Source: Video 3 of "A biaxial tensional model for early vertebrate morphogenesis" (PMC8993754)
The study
The authors combine time-lapse microscopy of chicken embryos with simple 2D mechanical simulations, in which tissue is treated as a viscous material pulled along circular and radial lines, to ask how the basic body form and the openings of the head (ears, eyes, nostrils, mouth) arise.

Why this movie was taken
It is one of the live recordings of sensory organ development in the chick head; this one covers the eye and nasal region. It shows a living, apparently untreated chicken embryo, filmed with a 4X objective on a Nikon Eclipse microscope. The single panel is greyscale; no fluorescent marker or dye is mentioned, so brightness reflects how light passes through the tissue and not any particular molecule. The file has 37 frames. The exact age, frame interval and total duration are not stated, and there is no clock, label or scale bar in the frames. The orientation of the head is not stated either.

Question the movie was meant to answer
How does the tissue of the nasal region change over time, and how does the timing compare with that of the eye?

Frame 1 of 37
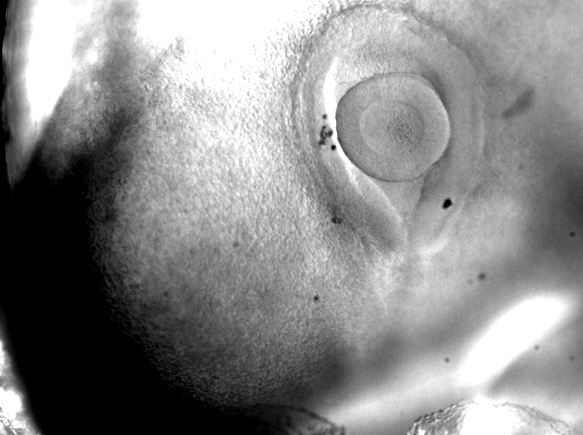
The chick head builds its eye and nose from the same surface ectoderm on different schedules, and here the eye is well ahead. In vertebrates, the optic vesicle grows out from the forebrain and meets the ectoderm, which thickens into a lens placode, sinks inward and pinches off as the vesicle folds into a two-layered cup. The olfactory placode, in front of the eye, thickens and then sinks into a pit, while neural crest-rich mesenchyme later swells around it to form the nasal prominences.

In this embryo the lens is already a smooth, rounded body inside the optic cup, and the ring within it probably marks the lens cavity or the boundary of elongating fibre cells. The cup's rim is interrupted by a gap running away from the lens: the optic fissure, still open, which normally marks the ventral side. The retinal pigment layer shows no obvious darkening, so I would guess day three of incubation.

The broad, finely granular tissue beside the eye is probably the forebrain and frontonasal region, and no distinct nasal pit is visible there. The movie asks when that sheet folds, and whether local cell shape change or wider tissue tension, as the authors propose, could drive it; images alone cannot measure force.

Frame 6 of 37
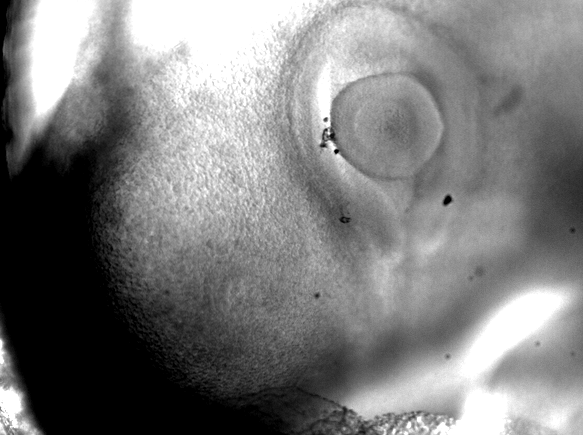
The nasal territory is being brought toward the eye while the first sign of a nose appears. The distance between lens and prospective nasal ectoderm falls by about 4% over this interval. The ectoderm of the face moves toward the eye almost as one block and the lens moves the other way, so the shortening is concentrated in the strip beside the optic cup, which loses about 8% of its length. Other chick recordings describe a contraction between nose and eye just before the nostril ridge forms (PMC9674774), and this fits. A slight roll of the head, foreshortening the slope between face and eye, could look similar.

By the end of the interval, faint concentric arcs lie on the dorsal, forward side of a slightly paler patch low on the bulging face, without a definite rim or hollow. This is probably the olfactory placode, where in other work tall, crowded cells pack together before the sheet bends. The ectodermal grain has also sharpened, so part of the arcs may simply have come into focus.

The eye gains no new structure: the lens keeps its size, and its blurred inner ring and fissure edges reflect focus.

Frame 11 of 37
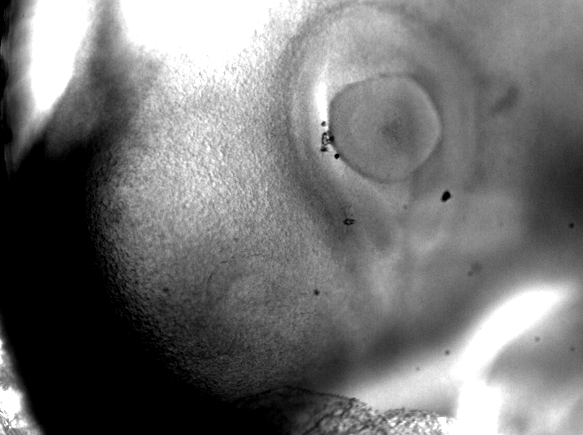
The prospective olfactory ectoderm is now marking out a border. The faint arcs join into a thin curved line on the dorsal side of the patch and the side toward the front of the head, with a second, softer dark arc inside it around a paler centre. Both strengthen steadily. Because the surrounding ectodermal grain stays about as sharp, refocusing alone explains them less well than before, which supports a placode. The line is probably a shallow crease or a change in cell height where thick placode meets thinner ectoderm. No deep hollow has appeared, so I would not call it a pit yet. The circular pattern fits the authors' ring-like tension, but apical constriction within the placode could also produce it.

The placode and lens keep approaching, but more slowly: their distance falls by another 2 to 3%, again mostly in the strip beside the optic cup. The placode itself shortens by only about 1% along that line. If this is contraction, it therefore acts mainly between nose and eye and not within the placode.

The lens does not grow, and its inner ring fades, probably through focus.

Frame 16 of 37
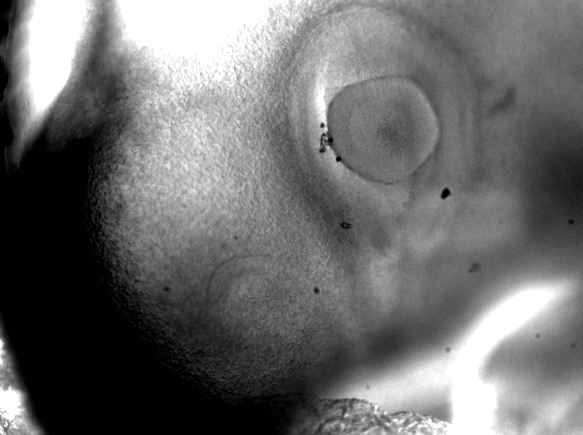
The olfactory ectoderm is consolidating its border but has not deeply sunk. The thin line around its dorsal, forward side becomes darker, smoother and more continuous, with a fainter arc nested inside it, yet it hardly moves inward. The placode is therefore probably deepening a crease at a fixed edge before its area narrows. Cells shortening or wedging at that edge could do this, as could tension along the ring; a slight change in focus may also sharpen the line. Without an overhanging rim, I still would not call it a pit.

The approach of nose and eye is ending: the lens-to-placode distance falls by only about 1% here. The line is strengthening as this movement fades, an order that would fit contraction between nose and eye preceding the nostril ridge, though the same slowing would follow if a head roll had stopped.

The lens shows no growth and the optic fissure's far edge remains visible, so the nasal border is changing while the eye looks nearly static.

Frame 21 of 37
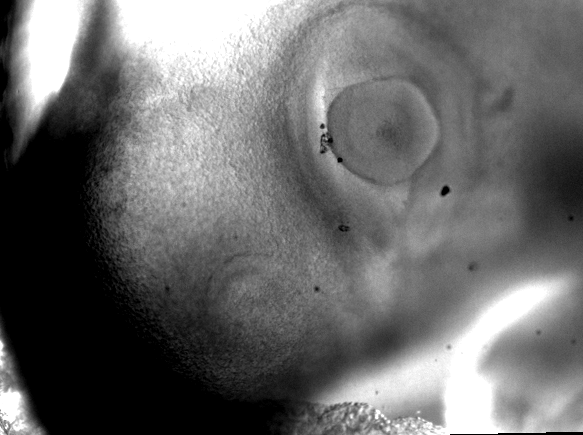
The olfactory ectoderm is probably starting to slope over a wider band and not only along one crease. Its outer line, smooth and single before, is now weaker and broken in places, while the softer shaded arc inside it persists around a centre that has become paler. An outer edge, a shaded band and a pale floor would fit a very shallow dish, whether placode cells constrict apically or the surrounding tissue crowds inward. The breaks in the line may come only from focus or surface texture. The patch has not clearly narrowed, and no overhanging rim or deep hollow is evident.

The placode and the eye have stopped approaching: their distance changes by less than half a percent. The early movement of the nasal territory toward the eye has therefore ended without springing back.

The lens keeps its size, with a slightly clearer dark centre, and an edge of the optic fissure is still visible; the nose remains the more active site.

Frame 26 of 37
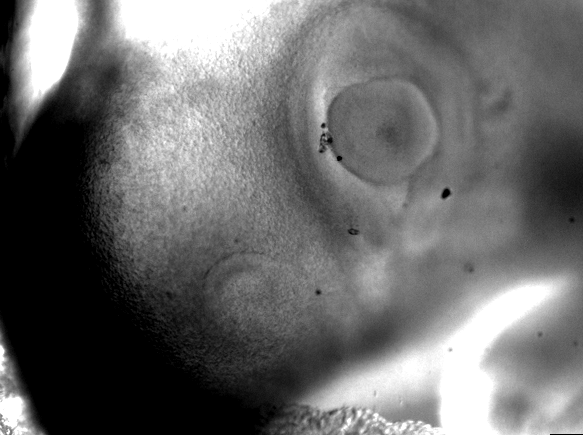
The olfactory ectoderm now has a single, better-defined border, probably the edge of a placode starting to form a shallow dish. The broken outer line gives way midway to a smooth one that curves around the dorsal side and down toward the front of the face. The shaded crescent persists just inside it, around a paler, granular centre. This is what a sheet sloping inward at its edge could look like, though line sharpness also follows focus. The border is open on the side toward the eye-mouth corner and the lower facial margin. In other chick embryos the nostril edge is likewise a horseshoe oriented toward that corner (PMC9674774), so the missing side may be real anatomy and not just poor contrast. The ring has not clearly narrowed, so bending seems to come before any closure. Apical constriction and ring-like tension remain equally possible.

Early in the interval the placode and the rest of the face shift together toward the front and back of the head, by about one to two degrees around the eye, with no change in lens-to-placode distance. That is a brief turn of the head, not nasal growth.

The lens keeps its size, and an edge of the optic fissure is still visible.

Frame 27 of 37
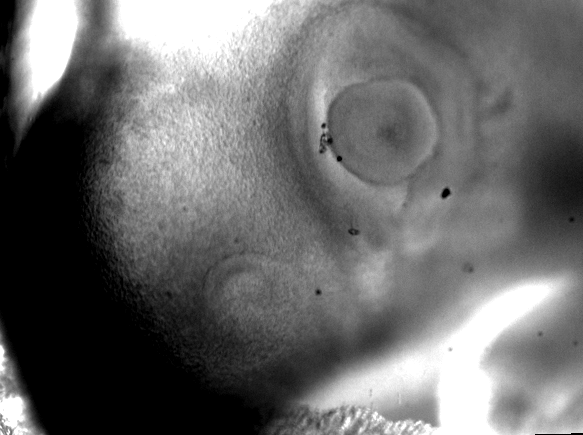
The olfactory ectoderm did not measurably change over this single frame, so any bending is slow compared with the frame interval. The placode's border keeps the same position and width, and the shaded crescent and paler centre inside it persist. The outer line and the grain of the surrounding ectoderm both look smeared along one direction in this frame only, which suggests a brief vibration during the exposure and not a loosening of the border. The crescent's persistence is better support for a sloping edge than the crispness of the line, though there is still no overhanging rim or deep hollow.

The lens keeps its outline and dark centre, and the fissure edge running from it is still visible. The eye therefore also holds steady, as expected for an organ whose lens had already rounded up before filming began.

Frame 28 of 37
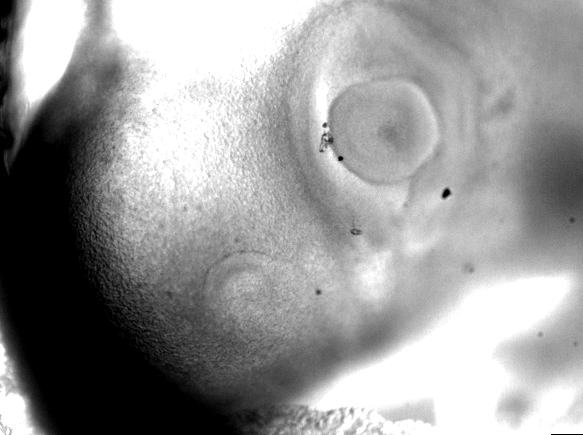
The olfactory placode keeps its size and place over this single frame, while the whole view becomes brighter. The border on its dorsal, forward side is again a thin, crisp line at the same radius, with the shaded arc and paler granular centre still inside it. Only the arc's lasting position is good evidence for a fixed placode edge, because its sharpness varies from frame to frame with imaging. The floor has not darkened and no lip overhangs it, so the dish remains shallow at most.

The face seems to bulge further outward, but the ectodermal grain on it stays in place. The brighter light is probably just revealing cells on the steep flank that were in shadow, where their pebbled relief now shows a continuous epithelium, so I would not read this as swelling of the nasal prominences.

The lens and the fissure edge beside it are unchanged.

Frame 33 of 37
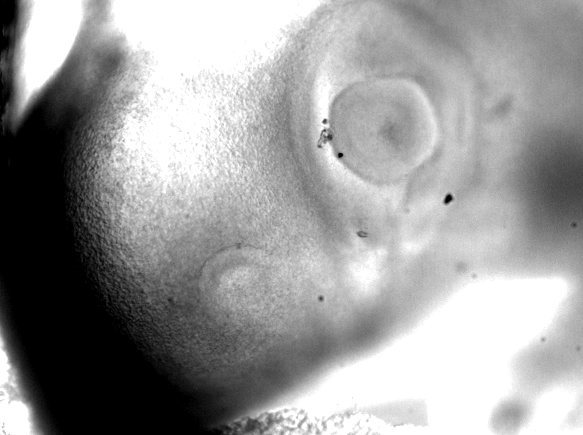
The face turns around the eye, and the olfactory placode travels with it unchanged. The placode drifts slightly at first, then in the last two frames moves faster toward the front and back of the head, together with the rest of the facial ectoderm. The distance from lens to placode stays constant to within half a percent, so a head turn explains this better than growth of the nasal prominences or renewed contraction between nose and eye. The turn could be a short, real jerk, or time may have been skipped between frames.

Inside the border little changes. The thin outer line keeps its radius, and the shaded band inside it does not darken; the pale centre stands out slightly more, which light on the tilting surface could produce. There is no overhanging rim, so the nostril remains a shallow dish at most. Dark specks over the face move against the ectodermal grain, and one now crosses the border line, so they lie on another layer and are not part of the placode.

The lens keeps its size, and the fissure edge remains visible.

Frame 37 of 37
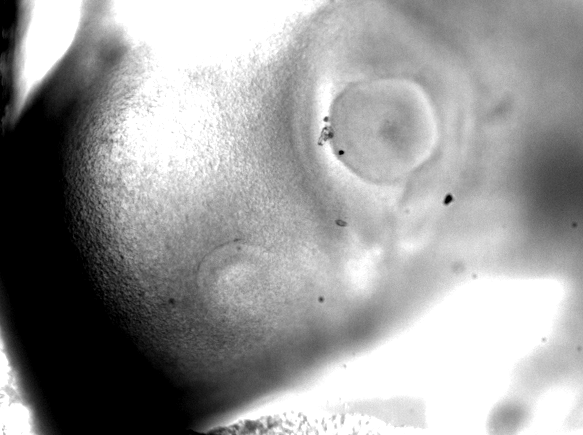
The olfactory placode ends the movie as a shallow, bordered patch, not an open pit. Its line and pale centre move together around the eye, toward the front of the face, mostly in the first step of this interval; then the whole face comes to rest. The lens-to-placode distance barely changes, so the end of a short head turn explains this better than placode widening or growth of the nasal prominences. A speck that lay on the line now sits just inside it because the placode passed beneath. The shaded band has not darkened and the border has not drawn in, so there is no clear sign of further deepening.

The lens keeps its size, and the fissure edge beside it persists. Overall, the nasal territory first moved toward the eye, then gained a curved border open toward the eye-mouth corner, while the already rounded lens changed little, so the nose clearly lags the eye. In the chick, invagination normally begins at stage 14 in the lens placode and stage 17 in the olfactory placode (PMC4736041). The arc is compatible with the authors' ring-like tension, but apical constriction or a difference in placode thickness could produce it too.

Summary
The chick eye and nose both draw on head surface ectoderm. A lens placode rounds up inside the optic cup, while the olfactory placode thickens and sinks into a pit. At frame 1 the lens was already rounded and the optic fissure open, but the nasal ectoderm was an unmarked granular sheet. From frames 1 to 16 the nasal territory and the lens came about 7% closer, most of it by frame 11 and concentrated in the strip between the placode and the optic cup; the approach then stopped. Faint arcs around a probable olfactory placode appeared by about frame 6 and joined into a thin curved border by frame 11, on the dorsal and forward side. From frames 16 to 26 the border became more continuous, with a shaded band inside it and a paler centre, suggesting at most a shallow dish. In two short episodes (about frames 21 to 24 and 31 to 34) the face turned as a unit around the eye without changing the lens-to-placode distance. No deep pit or overhanging rim formed, and the lens did not visibly grow. Real times are unknown because the frame interval is not given.

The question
The movie answers partly. The nasal ectoderm goes from no visible border (frame 1) to a thin, incomplete arc (frame 11), then a better-defined arc with a shaded inner band and pale centre (frames 26 to 37). The lens is rounded throughout, so the nose clearly lags the eye in shape, as expected in the chick, where invagination begins at stage 14 in the lens and stage 17 in the olfactory placode (PMC4736041). The authors title the movie as nasal pit formation; what is visible is its first edge. The length of the lag cannot be measured, because lens formation preceded filming and no clock is shown. Brightness and focus also change, notably in a step between frames 27 and 28, so bending depth is uncertain. The curved border is compatible with ring-like tension but does not test it against apical constriction, which in chick placodes depends on BMP activity (PMC4736041).

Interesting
First, the nasal territory approaches the eye before its border becomes distinct, and the strip beside the optic cup shortens by about 18% by frame 21 while the placode's own length toward the eye changes by only about 1%. Contraction between nose and eye has been reported before the nostril ridge forms (PMC9674774), but a head roll foreshortening that slope could mimic it. I am confident of the approach, less of its cause. Depth-resolved imaging with cell tracking, then a local laser cut in the strip, would separate them.

Second, the border is clear on the dorsal and forward side but missing toward the eye-mouth corner and lower facial margin (frames 11 to 37). A horseshoe-shaped nostril edge oriented toward that corner is described in other chick embryos (PMC9674774), though light and tissue tilt may hide the rest here. Optical sections of membrane-labelled embryos would show the full rim.

Third, the border strengthens at nearly fixed radius. Placode extent may be set before the sheet narrows. Confidence is moderate to low, since focus affects the line. A placode marker such as Dlx5 with cell tracking, then myosin inhibition, could separate prepatterning, constriction and outside tension.

